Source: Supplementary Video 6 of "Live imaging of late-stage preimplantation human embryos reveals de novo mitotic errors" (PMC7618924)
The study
The authors put H2B-mCherry mRNA into mouse and human preimplantation embryos by electroporation, film them live by light-sheet microscopy, and follow nuclei and chromosomes through the cell cycle at the blastocyst stage.

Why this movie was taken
To follow individual cells that contain a micronucleus (a small DNA body separate from the main nucleus). H2B-mCherry labels chromatin, shown in greyscale; labelling is mosaic, so unlabelled cells are not seen, and cell membranes are not marked. The file contains examples from mouse and human blastocysts; which clip is which species is not certain from the two frames seen. A red arrow marks the cell with a micronucleus and arrowheads mark the micronucleus itself. The opening frame is a wider view with no clock; the closing frame is a closer view with an hh:mm clock at 03:00. The methods give one image every 15 min. A scale bar appears in the closing frame, but its length is not stated for this movie.

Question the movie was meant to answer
What happens to a micronucleus over time in blastocyst cells of the two species?

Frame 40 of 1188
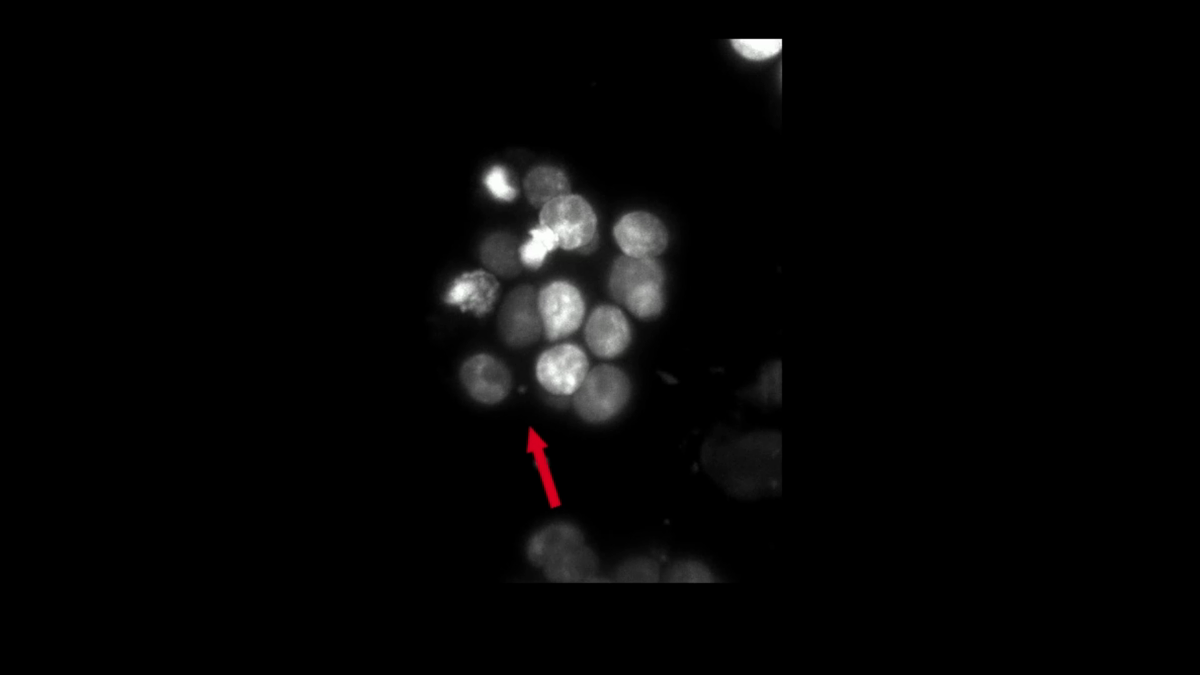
The cells here are from a mouse blastocyst, named by the opening title, which also gives the authors' reading, passive inheritance of a micronucleus. At this preimplantation stage an outer trophectoderm surrounds an inner cell mass and a fluid cavity, and cells divide without much pause. H2B-mCherry, translated from the electroporated mRNA, is built into nucleosomes, so it reports chromatin in whichever cells took up enough message. In other cells, a chromosome or fragment that lags at anaphase can acquire its own envelope and become a micronucleus. Such envelopes are often fragile and import poorly, so the DNA may replicate late, break, persist, be passed to one daughter or rejoin the main nucleus. The title is a claim that the clip must bear out.

Most labelled cells are now in interphase, with round, smooth-edged nuclei whose darker patches are probably nucleoli. Their unequal brightness fits mosaic mRNA uptake, though depth also contributes. Two cells hold compact, intensely bright chromatin, either mitotic or pyknotic, and a third has clumped, uneven chromatin that could be prophase or a dying nucleus; one frame cannot decide. The marked cell carries a faint chromatin speck separate from an intact interphase nucleus, consistent with a micronucleus containing little DNA. Without a membrane marker, its assignment to that nucleus, rather than to a neighbour, rests on the authors' arrow.

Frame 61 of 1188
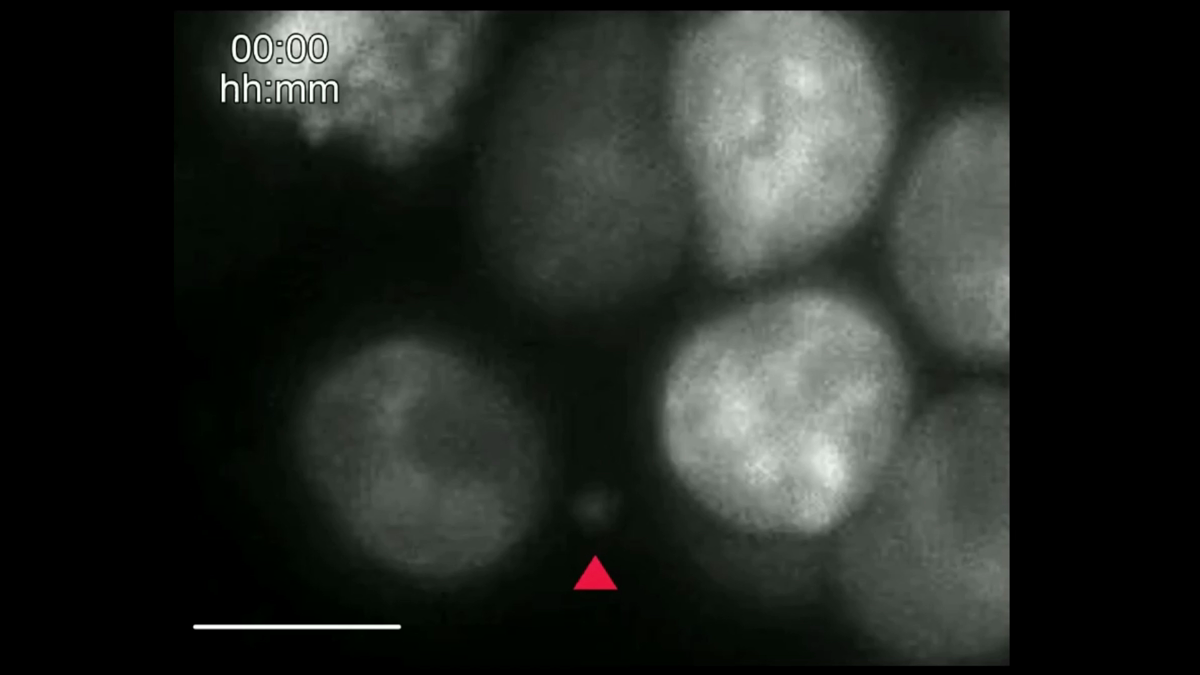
No time has passed for the embryo: this is a closer view of the same cells at clock 00:00, so it sets the starting state. The marked cell is in interphase, with a smooth-edged nucleus whose large chromatin-poor area is probably a nucleolus, and its micronucleus is a separate, roughly round chromatin body. A clear gap, about as wide as the micronucleus itself or slightly more, lies between it and that nucleus.

The micronucleus spans roughly a seventh of the nuclear diameter at half its brightness, and about a fifth with its blurred rim, so it is under 1% of the nuclear volume. A mouse chromosome averages 2.5% of the genome, so if its chromatin is packed similarly it probably holds a chromosome fragment or one small chromosome, though blur makes this rough. Its weak H2B-mCherry signal is closer to the dim nucleus than to the bright neighbour, as expected if they share one cell's histone pool, but small size, depth or poor import could also dim it. Envelope integrity cannot be judged from H2B alone.

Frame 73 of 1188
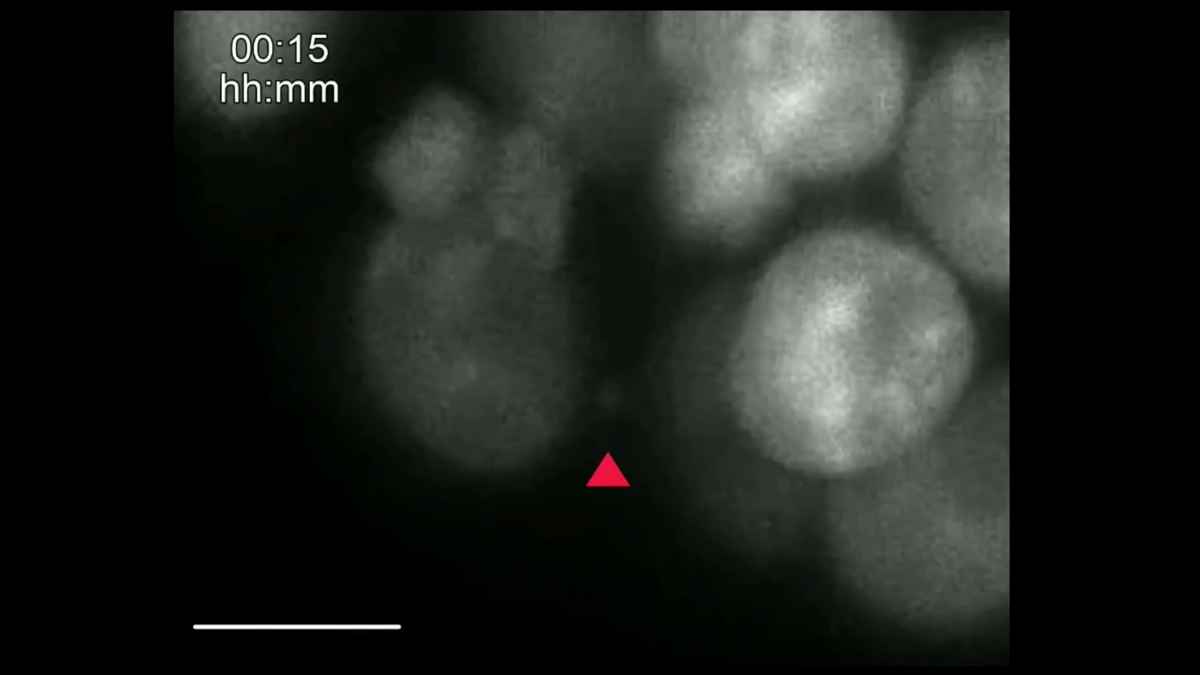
The marked cell stays in interphase over these 15 minutes and keeps its micronucleus outside the main nucleus, so the micronucleus has neither rejoined it nor entered a division. Both travel in nearly the same direction and by a similar distance, while the bright neighbour takes a different course; this modestly supports their belonging to one cell. The shared movement is probably the blastocyst shifting or rotating, with some local rearrangement of cells.

The micronucleus is fainter, but the main nucleus has dimmed too, so a change in depth is a simpler explanation than DNA loss or envelope rupture.

Two small rounded chromatin bodies now overlap the far end of the main nucleus. They could be lobes of it, parts of neighbouring nuclei brought into view, or fragments of a dying cell; H2B alone cannot separate these. The neighbour's dense chromatin patches are also rearranged, more likely by nuclear rotation than by condensation, since its outline remains smooth.

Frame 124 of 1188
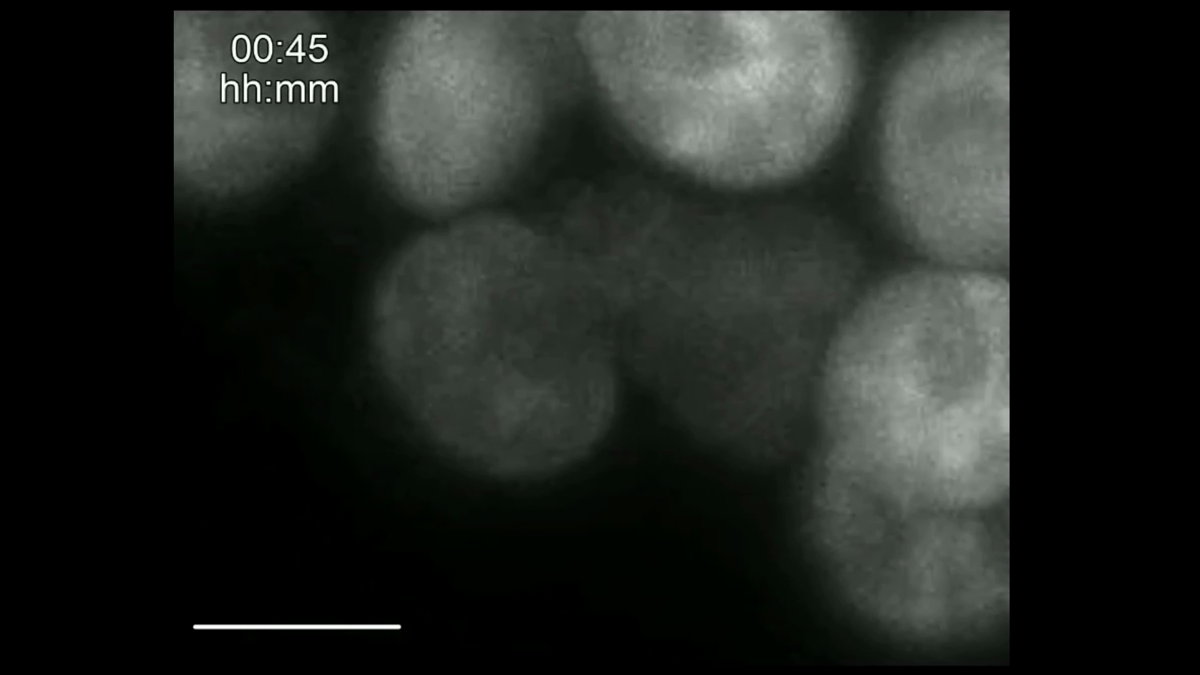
The marked cell remains in interphase, but the fate of its micronucleus becomes uncertain. At 00:30 the micronucleus is still a discrete body beside the main nucleus, and clearer than before, which supports my view that its earlier dimming was depth rather than DNA loss. By 00:45 it and the authors' arrowhead are gone. The main nucleus now reaches toward that gap, so overlap or drift out of the plane is likely, while fusion or DNA loss remains unproven.

Elsewhere dense, bar-shaped chromatin appears in two places at 00:45, probably edge-on metaphase plates of two cells or the separated sets of one late division. The sister reading has some support: both bars lie roughly across the line joining them, and a smaller clumped chromatin body sat about midway between them at 00:30. They are about 2.6 scale bars apart, however, and differ in tilt and brightness, so neither reading is secure. At the next time point, 15 minutes later, a larger, dimmer and smoother oval nucleus lies where one bar was, as expected from decondensation after mitosis, although another nucleus moving in is possible.

The small bodies at the main nucleus's far end give way to mottled chromatin outside its smooth outline, so lobes are now less likely than a neighbouring nucleus.

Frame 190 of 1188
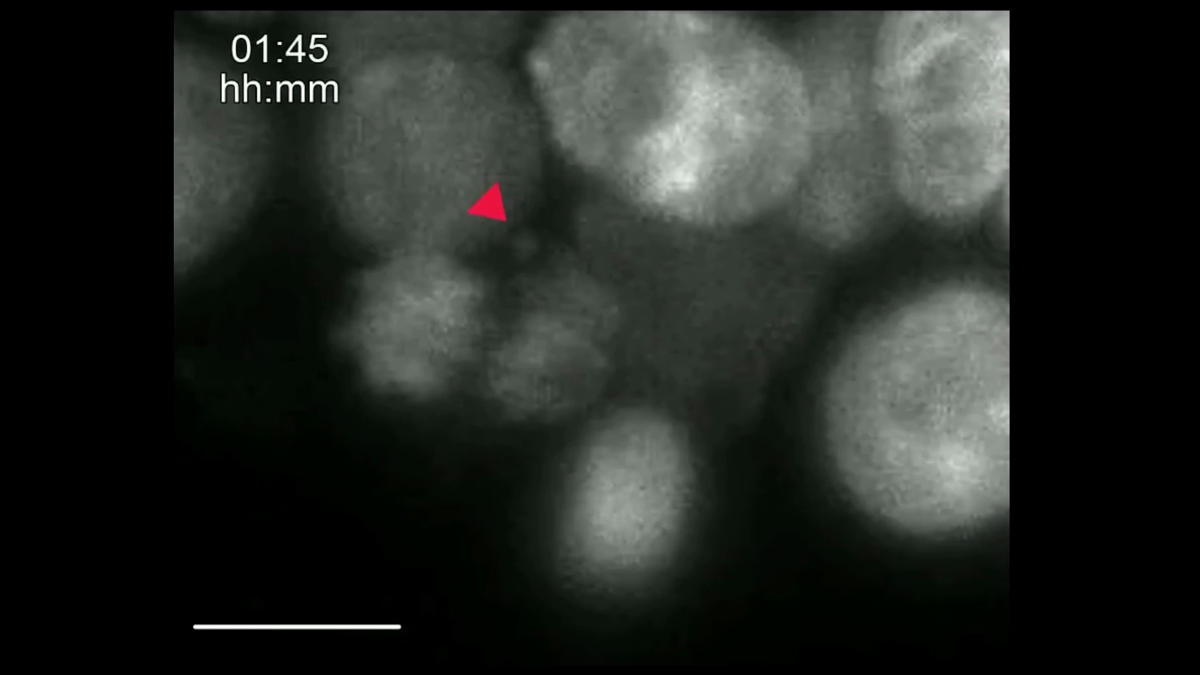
The marked cell has entered mitosis and divided its chromatin, but its micronucleus stays outside both chromatin sets. Its nucleus, still smooth at 01:00, shows by 01:15 coarse chromatin clumps along the rim, typical of prophase. By 01:30 the chromatin is a ragged, deeply cleft mass still as wide as the former nucleus, which fits prometaphase better than completed separation. By 01:45 there are two smaller, more compact sets, probably anaphase to telophase sisters. The nucleus was therefore probably in G2 when the clip began.

The authors' arrowhead returns at 01:30 on a small round body just outside the mass. If it is the original micronucleus, rejoining before mitosis is ruled out; a newly displaced chromosome or fragment is less likely but possible. Its failure to join the main chromosomes suggests poor spindle attachment, perhaps because it lacks a working kinetochore. In cultured human cells, most chromatids from micronuclei fail to build a proper kinetochore (PMC6051344). At 01:45 it lies beside the space between the two sets, only slightly closer to the dimmer one, so its position does not yet predict which daughter inherits it.

Jagged, mitotic-looking chromatin appears over a bright neighbour at 01:15. A smooth nucleus with that neighbour's nucleolar pattern is there again at 01:45, and a mottled nucleus had lain partly beneath it at 01:00. The jagged chromosomes therefore more likely belong to that underlying cell, and the new bright oval nearby may be one of its daughter sets.

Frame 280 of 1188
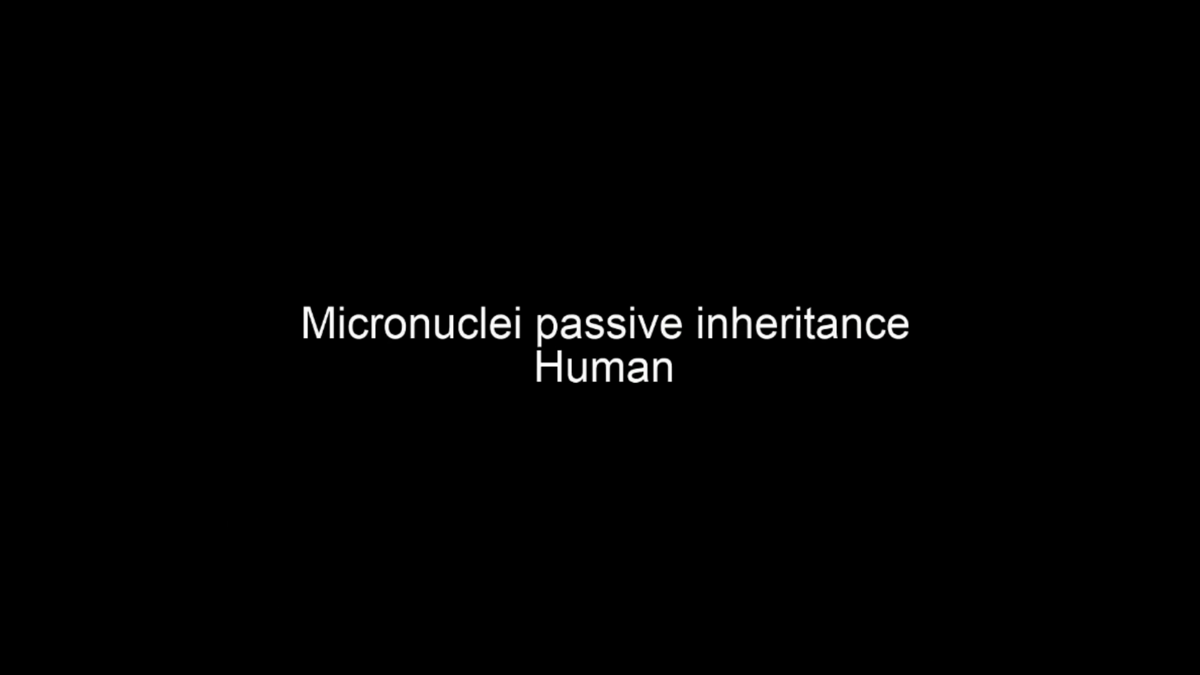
The marked cell's probable daughters return to interphase while the micronucleus stays separate. By 02:00 two small, smooth nuclei lie far apart, about 2.4 scale bars, with the micronucleus almost exactly midway between them. They then swell and dim, as expected when envelopes re-form, import resumes and the same histone pool fills more volume. Neither takes in the micronucleus, which persists as a compact body until 03:00, when it is faint, perhaps from depth or overlap.

The micronucleus ends beside the daughter that was slightly farther from it at 01:45, as that nucleus moves toward it. A body that starts midway and changes neighbours behaves like passive cytoplasmic cargo rather than a chromosome held by one spindle pole. Without membranes and across 15-minute gaps, neither the recipient nor the daughters' identities are certain.

A brighter neighbour supplies a contrast: its chromatin is mottled at 02:00, ragged at 02:15 and a plate by 02:45 that has not split by 03:00, fitting progression from probable prophase to metaphase.

The next title card keeps the authors' reading, passive inheritance, and introduces a human example.

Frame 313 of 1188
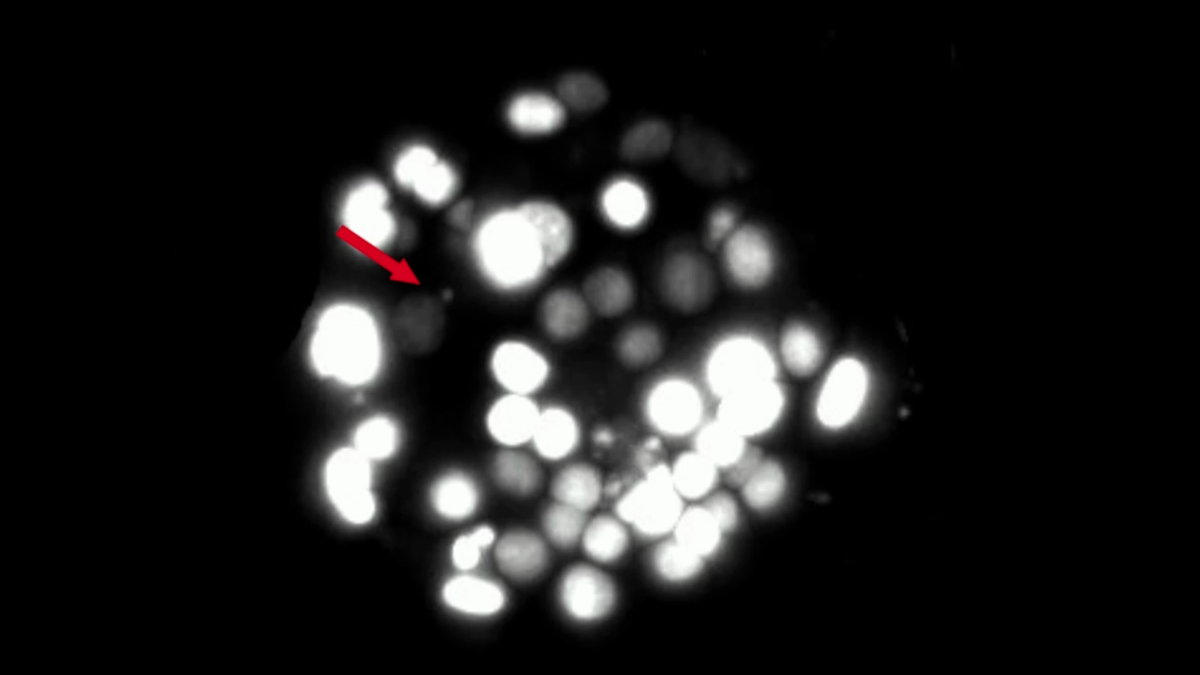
This is a different embryo, which the title identifies as human, so it sets a new starting state rather than continuing the earlier divisions. Its marked cell is in interphase, with a smooth, very dim nucleus and a small chromatin body just outside it. That body is roughly a fifth of the nuclear diameter, so it probably holds only a small part of the genome. Both are faint while nearby nuclei saturate, which weakly favours one cell's H2B-mCherry pool; low mRNA uptake or depth could explain the dimness.

Most other nuclei are round or oval and smooth-edged, as in interphase, though saturation hides chromatin texture in the brightest. The nuclei around the rim are probably trophectoderm, and the crowded group on the side away from the marked cell may be inner cell mass, but projection could create that crowding. Small, irregular chromatin bodies beside this group resemble apoptotic fragments, known from human blastocysts, so not every small DNA body here need be a micronucleus.

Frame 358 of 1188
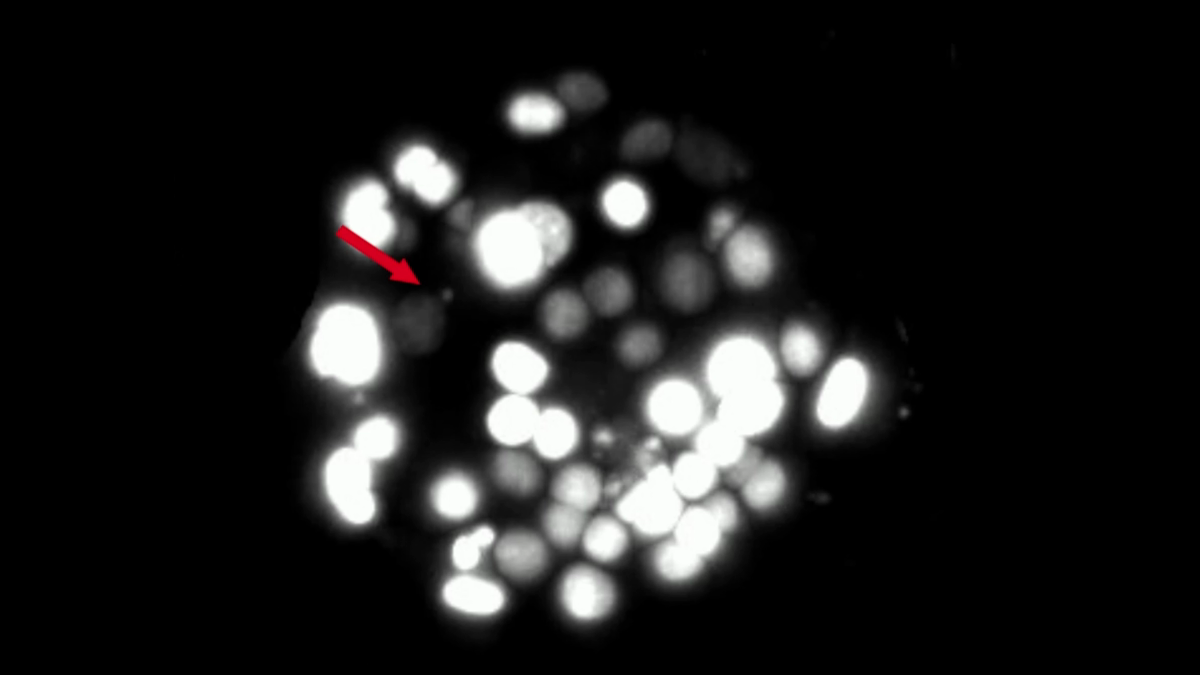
The human embryo did not visibly change: the marked cell's dim, smooth-edged interphase nucleus, its small chromatin body, the surrounding nuclei and the apoptotic-looking fragments all keep the same positions, shapes and brightness. Living blastocyst cells shifted noticeably within 15 minutes in the first clip, so this is almost certainly one time point held on screen, and it cannot be read as a stable or arrested micronucleus. The starting state therefore stands, with the micronucleus outside an intact interphase nucleus and its fate still open.

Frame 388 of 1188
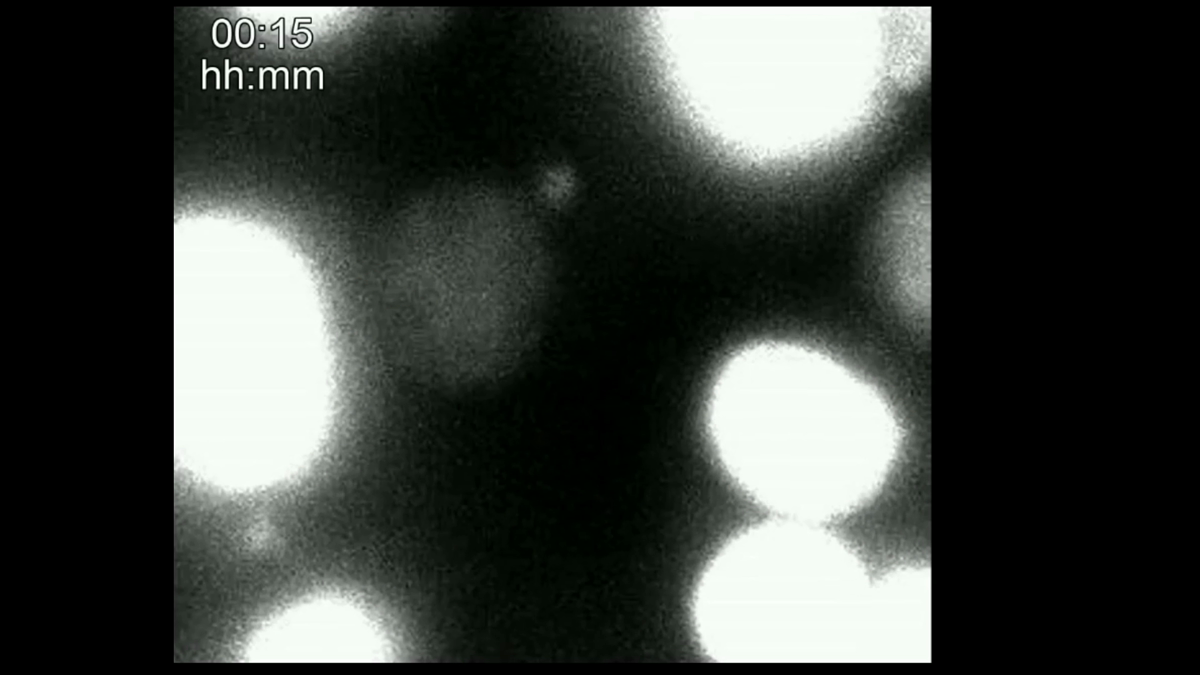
The human marked cell stays in interphase from 00:00 to 00:15. Its main nucleus keeps a smooth, oval outline with no sign of chromosome condensation, and its micronucleus remains a separate, compact body that neither fuses with it nor visibly fragments. The two shift in roughly the same direction while the large neighbouring nuclei move the opposite way, which modestly supports one cell holding both. They end slightly closer together, but the nuclear edge is too blurred to show contact. Both look a little fainter, so depth is likelier than DNA loss.

The neighbours' movement, and one nucleus changing its outline against an adjoining nucleus, probably reflect rotation and jostling between living cells. A second faint chromatin speck is now visible beside the large bright neighbour; it could be an apoptotic fragment or another micronucleus coming into view.

My earlier note called the wide view the starting state, but its nuclear arrangement and that speck match 00:15 better than 00:00.

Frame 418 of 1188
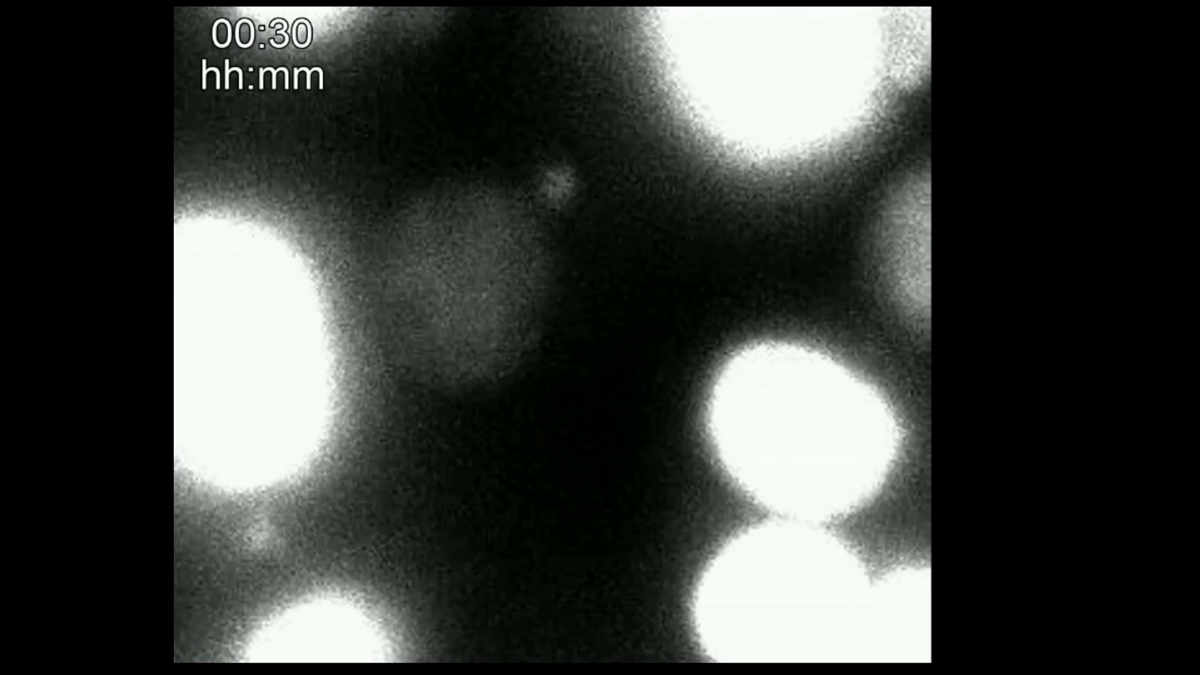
The human marked cell shows no new behaviour here: its smooth interphase nucleus, the micronucleus just outside it and the second chromatin speck beside the large bright neighbour are all unchanged. The clock moves from 00:15 to 00:30, but every nucleus keeps its exact place and outline, including the touching pair that had been shifting. These cells visibly jostled between 00:00 and 00:15, so the 00:15 image is still on screen under the new clock reading, and it is no evidence for 15 minutes of micronucleus stability. Neither fusion, rupture nor the onset of mitosis can yet be judged for this step.

This does not blur the timing of events. In the mouse clip there were thirteen distinct images for the thirteen clock readings from 00:00 to 03:00, with only a brief mismatch at each change, so each event there can be placed to within one 15-minute interval.

